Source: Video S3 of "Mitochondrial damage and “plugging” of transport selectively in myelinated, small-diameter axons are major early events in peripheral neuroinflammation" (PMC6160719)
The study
The authors use confocal microscopy in living, anaesthetised mice to study mitochondria in saphenous nerve axons of large and small diameter. They compare control animals, animals with experimental autoimmune neuritis (EAN, a model of Guillain-Barré syndrome, induced by immunising with peripheral nerve myelin antigens plus adjuvants), and axons whose mitochondria are damaged by laser.

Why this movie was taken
It shows the exposed saphenous nerve of a mouse on the day of EAN onset, filmed immediately after the nerve was exposed. The mice are Thy1-CFP-S-positive or -negative littermates; which was used here is not stated. Only TMRM is shown, in gray scale: this dye accumulates in mitochondria that keep their membrane potential, and can also label non-axonal mitochondria. Single panel; anterograde (towards the peripheral terminal) is to the right. Yellow arrows mark two axons; the green arrow marks an axon of larger calibre for comparison. The printed clock runs from 0 to 198, consistent with seconds at the stated 1.97 s per frame. Scale bar 10 µm.

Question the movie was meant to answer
At EAN onset, how are polarized mitochondria distributed and how do they move along axons, and does this differ between the marked axons?

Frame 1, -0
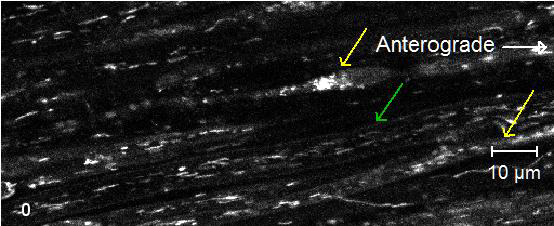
The saphenous nerve is a sensory nerve whose axons run far from their cell bodies in the dorsal root ganglia, so they depend on mitochondria delivered along microtubules: kinesin generally carries them toward the terminal and dynein back toward the soma, while most stay docked and make ATP locally. Myelinating Schwann cells wrap the larger axons, and EAN directs T cells, macrophages and antibodies against this myelin. The movie asks whether axons at disease onset keep their mitochondria polarized and moving, and whether the marked axons differ.

Many mitochondria still hold a membrane potential, since TMRM labels numerous slender rods lying along the fibres. Their distribution is uneven. At the upper yellow arrow, polarized mitochondria crowd into a dense cluster beside a hazy, tapering segment; this could be a paranode, where mitochondria can gather normally, a local transport block, or Schwann cell mitochondria, which TMRM also labels. At the other yellow arrow they form a nearly continuous streak. The larger axon at the green arrow holds fainter, thinner, more separate mitochondria, which may reflect weaker polarization or simply a different focal depth. Dark stretches could be myelin or axon without polarized mitochondria. One frame cannot show which mitochondria are moving.

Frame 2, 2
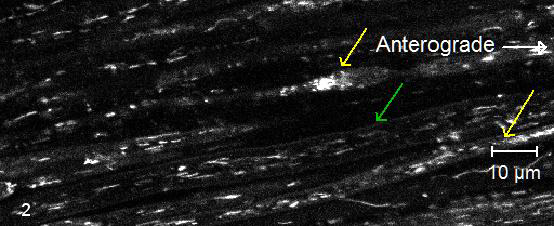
Most polarized mitochondria hold their positions over these two seconds, as expected for organelles that are largely docked along the axon. Long rods and the bright irregular groups in the neighbouring fibres stay put. The dense cluster at the upper yellow arrow and the streak at the lower one also persist without visible spreading or clearing. In resting mouse saphenous axons, mobile mitochondria average about 0.3 µm/s (PMC3876979), so a typical runner would shift only about 0.6 µm here, roughly its own width, and two frames cannot separate it from a docked neighbour.

A few hazy bodies sharpen and brighten in place while nearby rods fade. Mixed changes of this kind fit slight tissue motion through the confocal plane better than gain or loss of membrane potential. The curved, bright-rimmed structure at the proximal edge of the field also changes its outline; it may be mitochondria around the nucleus of a non-axonal cell. Stalled transport cannot yet be distinguished from normal docking at either marked axon.

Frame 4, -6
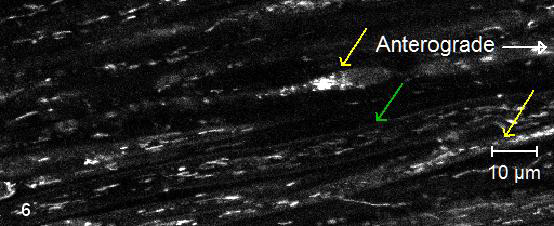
Polarized mitochondria remain largely docked over these four seconds. The dense cluster at the upper yellow arrow and the streak at the lower one keep their places, as do most rods in neighbouring fibres and the long, wavy mitochondria between them.

The fibre at the upper yellow arrow now shows its shape more clearly: the hazy segment beside the cluster narrows distally, and a second hazy segment widens beyond a dark constriction. Two tapering ends facing each other suggest a node of Ranvier, with the cluster on its proximal, paranodal side, though TMRM alone cannot prove this. Mitochondria can gather there normally, so the cluster is not in itself evidence of blocked transport. A few more puncta appear along its proximal tail and the lower edge of the hazy segment, but without a traceable path they may simply have come into focus.

Around the lower yellow arrow, rods fade in some fibres while others sharpen, again fitting a small focal shift better than depolarization. I see no convincing runner in the marked axons.

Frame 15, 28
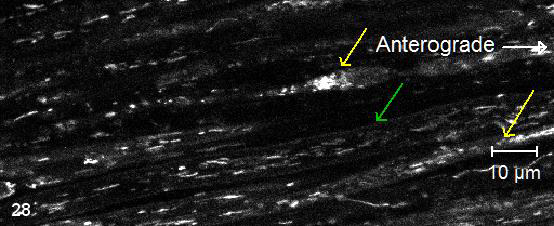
Most polarized mitochondria stay anchored over these 22 seconds, but slow transport is under way. In the fibre feeding the upper cluster, a rounded punctum creeps about 2 µm anterograde along the beaded row, near 0.1 µm/s, while brighter puncta in the same row keep their places. Tissue drift would have carried them all, so motor-driven movement fits better. In the wide axon below the green arrow's tip, a short mitochondrion probably slides about 4 µm retrograde between 12 and 18. Mobile mitochondria average about 0.3 µm/s in resting saphenous axons (PMC3876979), so this axon's traffic is lively and the punctum slow.

The cluster at the upper yellow arrow and the streak at the lower one keep their places and their TMRM signal, so neither site is clearly depolarizing, dispersing or growing. Short rods just proximal to the lower streak brighten and fade along a narrow path, where changing focus could do the same.

Between the two hazy tapers, a faint thin bridge now crosses the dark gap. This modestly supports a continuous axon narrowing at a node.

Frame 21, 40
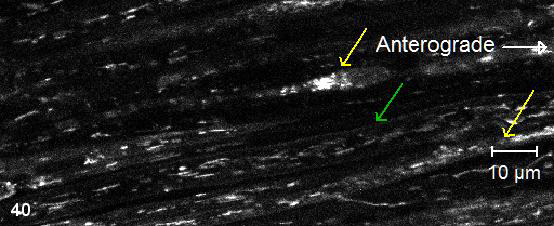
The nerve keeps most polarized mitochondria docked for another 12 seconds while a few keep travelling. In the wide green-arrow axon, a short mitochondrion advances about 3 µm anterograde between 34 and 40, and another slides about 4 µm retrograde by 36, so kinesin and dynein traffic share this axon. In the row feeding the upper cluster, the creeping punctum gains little more. The cluster keeps its position and TMRM signal, and the streak at the lower yellow arrow persists with only modest dimming, so neither accumulation grows visibly.

The rounded puncta proximal to the upper cluster now look dim, but these mitochondria have probably not depolarized. They faded by clock 32, returned in nearly the same places at 34, then faded again. Short rods in a separate fibre below faded and recovered at about the same time, while a hazy structure above tended to brighten as they dimmed. That pattern fits tissue moving through the focal plane, perhaps with breathing, better than independent potential changes in each axon. Brightness comparisons with the green-arrow axon, faint here, carry the same caution.

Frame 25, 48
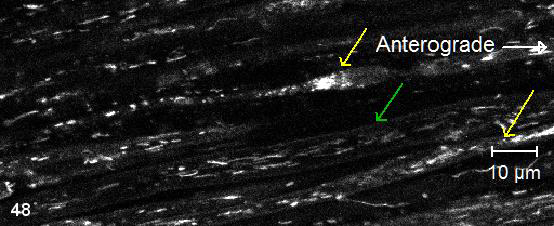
Transport continues most clearly in the wide green-arrow axon, where two mitochondria head toward each other over these eight seconds: one runs about 5 µm retrograde, near 0.6 µm/s, and another moves about 4 µm anterograde. Both hold TMRM, so polarized mitochondria are being carried both ways in this axon.

The fibre marked by the upper yellow arrow holds polarized mitochondria well proximal to its cluster. A beaded row of puncta, dim at clock 40, partly returns by 46, is bright at 48 and can now be followed almost continuously into the cluster. Its brightest puncta return near their earlier positions, and many fibres change abruptly together between 46 and 48, so a shift in focal plane explains the row better than delivery or repolarization. One punctum within the row lies slightly farther distal than before and continues its slow anterograde creep.

Mitochondria in this row look mostly short and rounded, whereas many neighbouring fibres contain slender rods. In other work, injured axons accumulate rounded mitochondria through fission or swelling, so inflammatory stress is possible. Small calibre or a Schwann cell origin could also account for this. The cluster keeps its place and signal.

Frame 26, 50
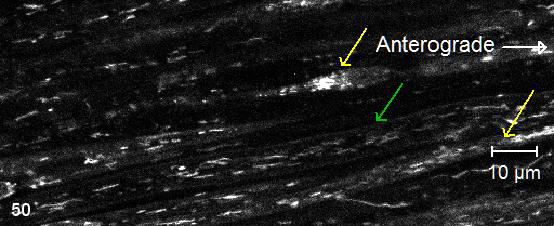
The nerve's mitochondria remain mostly docked and polarized, and these two seconds bring mainly another passage through the focal plane. The clearest transport is in the green-arrow axon, where the retrograde mitochondrion moves on by 1 to 2 µm. Near the proximal edge, rods in several upper fibres fade or blur while those in fibres below sharpen. Such opposite changes in neighbouring fibres fit axons lying at different depths better than a shared fall in membrane potential.

The beaded row leading into the upper cluster dims again except close to the cluster, where mitochondria still hold TMRM. The cluster itself and the lower streak persist, with no clear departure or arrival.

One long mitochondrion near the proximal edge looks shorter at its proximal end, while a short bright one beside the curved non-axonal structure gains a rod-like extension. Fission or fusion is possible, but a tilted organelle crossing the optical section is likelier. This weakens my earlier hint of stress: the short, rounded profiles in the beaded row could partly be rods caught in cross-section.

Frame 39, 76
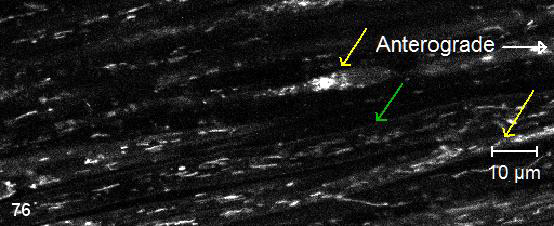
Several axons deliver mitochondria over these 26 seconds, although most organelles stay docked. In the fibre leading to the lower yellow-arrow streak, a bright rod moves about 5 µm anterograde, near 0.2 µm/s, toward the packed stretch proximal to the streak. In the green-arrow axon, an anterograde and a retrograde mitochondrion pass each other near 54. The anterograde one covers about 7 µm and stops by 62, which shows a moving mitochondrion docking, while the retrograde one travels about 10 µm by 66.

In the row feeding the upper cluster, two rounded puncta creep distally at roughly 0.1 µm/s while neighbours stay fixed. The cluster remains strongly TMRM-positive, and its core looks somewhat more compact at 76 without a clear gain. Far proximal, other puncta brighten around 54 to 58 and fade in place, so focus still confounds brightness there. The lower streak also persists.

The long wavy mitochondrion nearby keeps its shape, arguing against widespread fragmentation. Sustained polarization and continuing movement together suggest that energy supply and motors still work in these axons at this moment.

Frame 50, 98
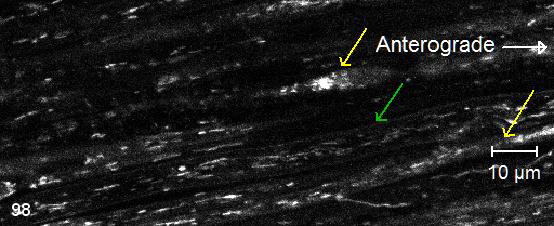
Polarized mitochondria are advancing in both yellow-arrow axons while most neighbours stay docked. In the upper fibre, a punctum close to the cluster moves about 4 µm anterograde to join the tail, near 0.15 µm/s, and another far proximal creeps about 3 µm. In the lower fibre, one rod finishes its anterograde run by about 84 among the packed mitochondria proximal to the streak, and a second sets off around 88. These rates are at or below the 0.3 µm/s average of resting saphenous axons (PMC3876979). In the green-arrow axon, a mitochondrion about 4 µm long glides anterograde faster, near 0.45 µm/s.

The upper cluster keeps its TMRM signal and does not visibly grow, so what arrives is small beside what is already held. The lower streak keeps a fixed, bright proximal end beside a dimmer stretch of fibre, which could be a docking site, a partial blockage or the fibre entering focus.

Just above that streak, a long mitochondrion seems to give way to a separate punctum at 84, looks rod-like again around 88 to 90, and shows the punctum once more at 98. Focus drift explains this reversal better than repeated fission and fusion.

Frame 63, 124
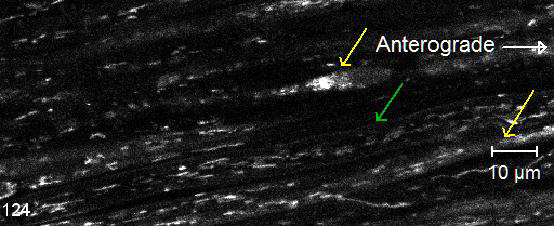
Anterograde transport is now plain in the marked axons. In the fibre leading to the lower streak, a rod travels about 5 µm by 112, pauses for some 8 seconds, then moves on, a typical run-and-dock pattern. Farther proximal, in what appears to be the same fibre, another covers about 11 µm at roughly 0.4 µm/s. In the wide green-arrow axon, a mitochondrion about 4 µm long glides some 14 µm at about 0.5 µm/s, so this axon has mobile mitochondria but no comparable accumulation.

The upper cluster retains its position and TMRM signal. Its tail looks more continuous again, and a small profile reaches the cluster's proximal edge, consistent with slow delivery. Farther proximal, another punctum creeps about 1 µm.

Outside the cluster, on a thin fibre above it, a rod approaches slowly and comes to rest beside the upper arrow's tip by 116, after advancing nearly 3 µm in this interval. A short rod on a thin fibre above the lower streak sharpens by 112, but it lies where one was visible early in the recording, so focus is likelier than arrival. The bright proximal end of the lower streak softens by 124, probably through slight defocus.

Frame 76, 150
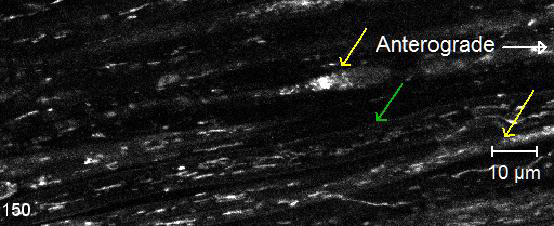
Mitochondria keep moving into the fibre of the lower streak for another 26 seconds. One, in what appears to be its proximal stretch, advances about 11 µm at roughly 0.4 µm/s, and the rod that had paused farther distal creeps 3 to 4 µm toward the packed region. In the upper fibre, the rounded punctum in the beaded row gains about 2 µm toward the cluster. The cluster itself holds its place and TMRM signal, so slow delivery does not visibly enlarge it. The mitochondrion beside the tip of the upper arrow also inches forward by about 1 µm, nearly at rest.

The green-arrow axon carries traffic both ways: the long anterograde mitochondrion runs on until about 134, and a retrograde one moves about 3 µm by 150.

In the central bundle proximal to the green arrow, mitochondria roughly 10 µm long keep their length and position, which argues against widespread fragmentation. One short rod sharpens at 142, and by 146 a punctum shows 3 to 4 µm proximal to it. A faint retrograde track passes here, so a run is possible, but at 150 both profiles are visible and two docked mitochondria remain an alternative.

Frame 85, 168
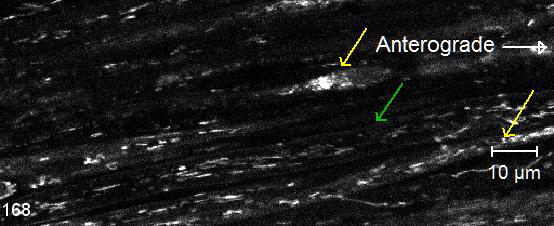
A polarized mitochondrion apparently crosses the dark constriction beside the upper cluster, moving about 5 µm anterograde between 146 and 162 at roughly 0.3 µm/s. If the constriction is a node of the same axon, transport through it is not completely blocked. Proximally, the creeping punctum gains another 1 to 2 µm, while the cluster stays in place and TMRM-positive.

In the lower yellow-arrow fibre, a mitochondrion is still advancing at 152 to 158, and from 160 a bright rod lies just ahead of it, probably this organelle paused or one entering focus. In the green-arrow axon, one mitochondrion runs about 8 µm anterograde from 150 to 168, near 0.45 µm/s, while a longer one slips about 3 µm retrograde.

Focus shifts continue. The beaded row fades by 156, returns at 160 to 162, then fades again. Between 164 and 168, short mitochondria in a hazy fibre of the proximal central bundle brighten where they lie, a long one just beyond fades, and the lower streak looks crisper. Such opposite changes suit axons at different depths better than local repolarization, and the long mitochondrion's loss from view is not evidence of fission.

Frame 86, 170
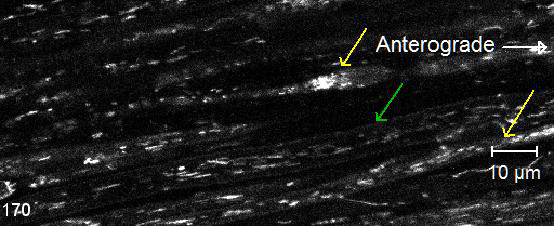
The fibre at the upper yellow arrow still holds its string of polarized mitochondria, and within two seconds they reappear together. Rounded puncta return along more than 25 µm of fibre proximal to the cluster and join its tail, all between 168 and 170. Motors that carry a mitochondrion about 0.6 µm in that time in resting saphenous axons (PMC3876979) could not deliver a whole row at once, so the tissue has most likely shifted back through the focal plane. This supports the reading at 168 that these organelles had left focus.

Deeper or shallower neighbours change the opposite way, in place. The hazy body above the row fades, a rod in the fibre below almost vanishes where it lay, and several short mitochondria that had brightened by 168 dim again. The long wavy mitochondrion in the lower bundle also loses much of its visible length, which is probably defocus rather than fission. The upper cluster and lower streak remain in place and TMRM-positive, and the bright rod in the lower fibre stays paused; two seconds are too short to judge slower movement.

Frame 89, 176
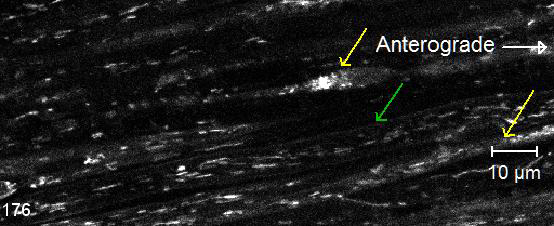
In the lower yellow-arrow fibre, a bright rod that had rested proximal to the streak now stretches: its distal end reaches 2 to 3 µm further anterograde by 176 while its proximal end stays put. That is how a mitochondrion pulled by kinesin from one end would look, although a tilted organelle sliding into focus could mimic it. A smaller mitochondrion just behind it also advances 1 to 2 µm.

Most other polarized mitochondria remain docked. The beaded row proximal to the upper cluster dims in place by 174 and stays faint at 176, while the cluster and the nearest part of its tail keep their TMRM signal. Its return at 170 was therefore another brief pass through focus. The lower streak persists, slightly hazier.

In the central bundle, a slender mitochondrion about 10 µm long shows at 172, nearly vanishes at 174 and is back in the same place at 176. Its whole length returns at once, so focus explains it better than transport or a transient loss of potential. Just below, rods beside a fixed bright punctum look more broken up, but their outer ends barely move, so fission is not established. The long wavy mitochondrion regains most of its length.

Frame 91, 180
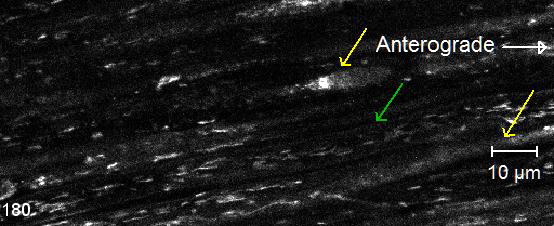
In the lower yellow-arrow fibre, the stretched rod appears to divide by 178: a short piece stays at its old place and a longer one lies 3 to 4 µm further anterograde, with a gap between them. Fission followed by transport of the distal part would fit, and this precedes the larger focal shift, but two mitochondria sliding apart would look the same.

Most other polarized mitochondria remain docked. After 178, many fibres switch together. The beaded row proximal to the upper cluster almost disappears, while the hazy body above it resolves into a bright, curved structure about 5 µm long, perhaps mitochondria packed beside a non-axonal nucleus. This repeats their opposite pattern, so a change of depth explains it better than depolarization.

The upper cluster loses its peripheral puncta but keeps a compact, TMRM-positive core in place. Its mitochondria therefore probably span several depths, which would also explain the compaction at 76. Puncta sharpen near the presumed node, with no visible approach.

In the central bundle, the 10 µm mitochondrion fades at 178 and returns at 180, while the fixed bright punctum dims where it lay. The lower streak dims proximally, but no organelle is seen leaving it.

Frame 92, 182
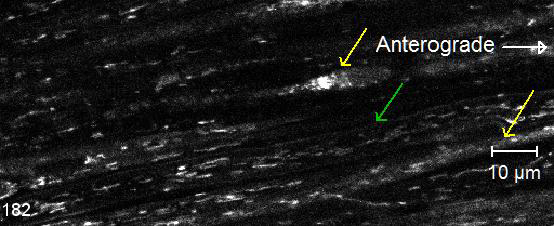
The nerve's mitochondria stay docked and polarized as the tissue probably shifts back through the focal plane, largely reversing the change seen at 180. The upper cluster regains the puncta around its core and along its proximal tail within two seconds. That supports mitochondria stacked at several depths rather than organelles leaving and being redelivered. Farther proximal, the beaded row returns only as faint, blurred spots, while the curved body above it loses its sharp, bright edge without moving.

In the central bundle, the fixed bright punctum reappears where it had dimmed, so it had not depolarized for good or been transported away. Short mitochondria also appear together in the hazy fibre above it, with no visible approach. In the lower bundle, a thin, wavy TMRM-positive line can now be followed for roughly 15 µm distally. It could be one long mitochondrion or several end to end in a fine axon; sudden growth is unlikely.

The lower streak brightens in place, and neither yellow-arrow axon shows a traceable run.

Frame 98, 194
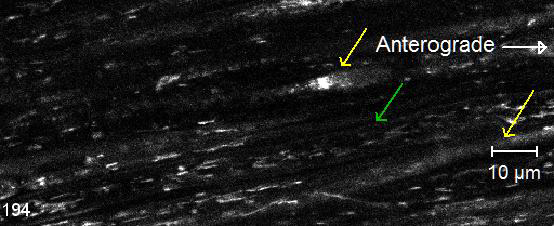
Most of the nerve's polarized mitochondria stay docked for another 12 seconds, but transport has not stopped. In the green-arrow axon, a short mitochondrion runs about 3 µm anterograde between 186 and 192, near 0.5 µm/s. In the lower yellow-arrow fibre, the two pieces proximal to the streak stay apart; the distal one has paused with little further advance, so its move was brief. The upper cluster keeps its TMRM-positive core while its surrounding puncta and tail thin out, and the curved body proximal to it sharpens from about 186 to 190. This is the same opposite pairing as at 180, so a change of depth remains likelier than mitochondria leaving or depolarizing.

In the central bundle, the 10 µm mitochondrion keeps its length and place. A short rod beside the fixed bright punctum disappears by 184, through loss of focus or slow retrograde movement.

Between 192 and 194, long thin mitochondria appear along their full length in the lower bundle while the lower streak dims. Elongation by growth or fusion would hardly happen so abruptly in several places. These fibres therefore still contain long, polarized mitochondria.

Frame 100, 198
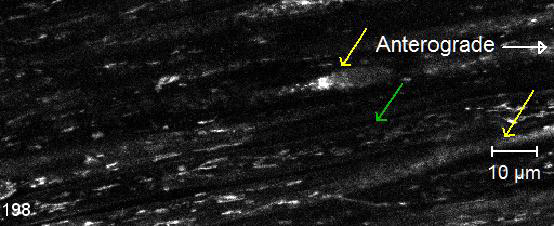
The nerve ends the recording with most polarized mitochondria still docked, and the last four seconds add no clear run. The upper cluster keeps its TMRM-positive core, and puncta along its proximal tail stand out again by 196. The lower streak also persists, and the piece that had moved within its fibre remains paused.

In the central bundle, the 10 µm mitochondrion holds its place. Below it, a long thin mitochondrion breaks into faint segments by 198 while a neighbour brightens where it lies; with opposite changes this close together, focus is likelier than fission. A punctum sharpens in the fibre just above the lower streak by 198, but I see no approach.

Over 198 seconds, both yellow-arrow axons thus kept their accumulations while mitochondria continued to move toward them, slowly in the upper fibre and at up to about 0.4 µm/s in the lower. The wide green-arrow axon carried mitochondria both ways without a comparable accumulation. Polarized mitochondria piling up at EAN onset therefore need not mean a general arrest of transport; a local slowing, a partial block or normal docking could hold them. Without a control nerve, this movie cannot say which.

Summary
Saphenous axons depend on mitochondria carried by kinesin toward the terminal and by dynein toward the soma. Many dock and supply ATP locally, and TMRM reports those that keep a membrane potential. At EAN onset, many mitochondria were polarized, mostly as slender rods and thin wavy threads. From 0 to 198 s most held their positions, but a minority moved in all three marked axons. The upper yellow-arrow fibre kept a dense cluster beside a hazy taper, probably near a node, while rounded puncta crept toward it at roughly 0.1 µm/s and one mitochondrion apparently crossed the constriction beyond it (146 to 162 s). The lower kept a nearly continuous streak while rods approached it at about 0.2 to 0.4 µm/s with pauses. The wide green-arrow axon carried mitochondria both ways, at up to about 0.6 µm/s. Whole groups also faded and returned (48, 168 to 170 s) while neighbours changed the opposite way, which tissue moving through the focal plane explains better than cycles of depolarization. Neither accumulation visibly grew.

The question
The movie answers most of it. Polarized mitochondria are unevenly spread: crowded in the upper yellow-arrow fibre (frames 1, 63, 100), lined up as a streak in the lower (frames 1, 25), and fainter and scattered in the larger green-arrow axon. Most are stationary, yet transport continues. The runs I could follow in both yellow-arrow axons were anterograde; the green-arrow axon showed both directions, including two mitochondria passing each other near 54 s. In healthy resting saphenous axons most mitochondria are also stationary and moving ones average 0.30 µm/s (PMC3876979), so the lower and green-arrow axons fall in a normal range and the upper one looks slow. The marked axons therefore differ more in what they accumulate than in whether transport works. Focus shifts hide some movement, and without a control nerve filmed the same way, the movie cannot show that EAN caused the accumulations.

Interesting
First, the upper cluster lies beside two facing tapers, and a mitochondrion apparently crosses the constriction between them. This suggests a node where mitochondria are retained but not fully blocked. I am moderately sure of a node, less sure of the retention. In healthy saphenous axons, even intense firing does not pile mitochondria up at nodes (PMC3876979). In the same field 80 min later, the lower streak looks longer and brighter, so continued delivery may build accumulations slowly; display settings could contribute. Caspr and sodium-channel staining, with photoactivated mitochondria tracked toward the site, would test this.

Second, the row proximal to that cluster looks rounded and partly creeps slowly, while neighbouring fibres hold mitochondria about 10 µm long. This could mean fission or swelling confined to one fibre, or rods seen in cross-section; my confidence is low. Fast z-stacks with an axonal mitochondrial label, then electron microscopy, could decide.

Third, a curved structure about 5 µm long near that row was sharp at 180 and 198 s. It may be polarized mitochondria beside a Schwann cell or macrophage nucleus; confidence is low to moderate. A nuclear dye with Schwann cell and macrophage reporters would identify the cell.

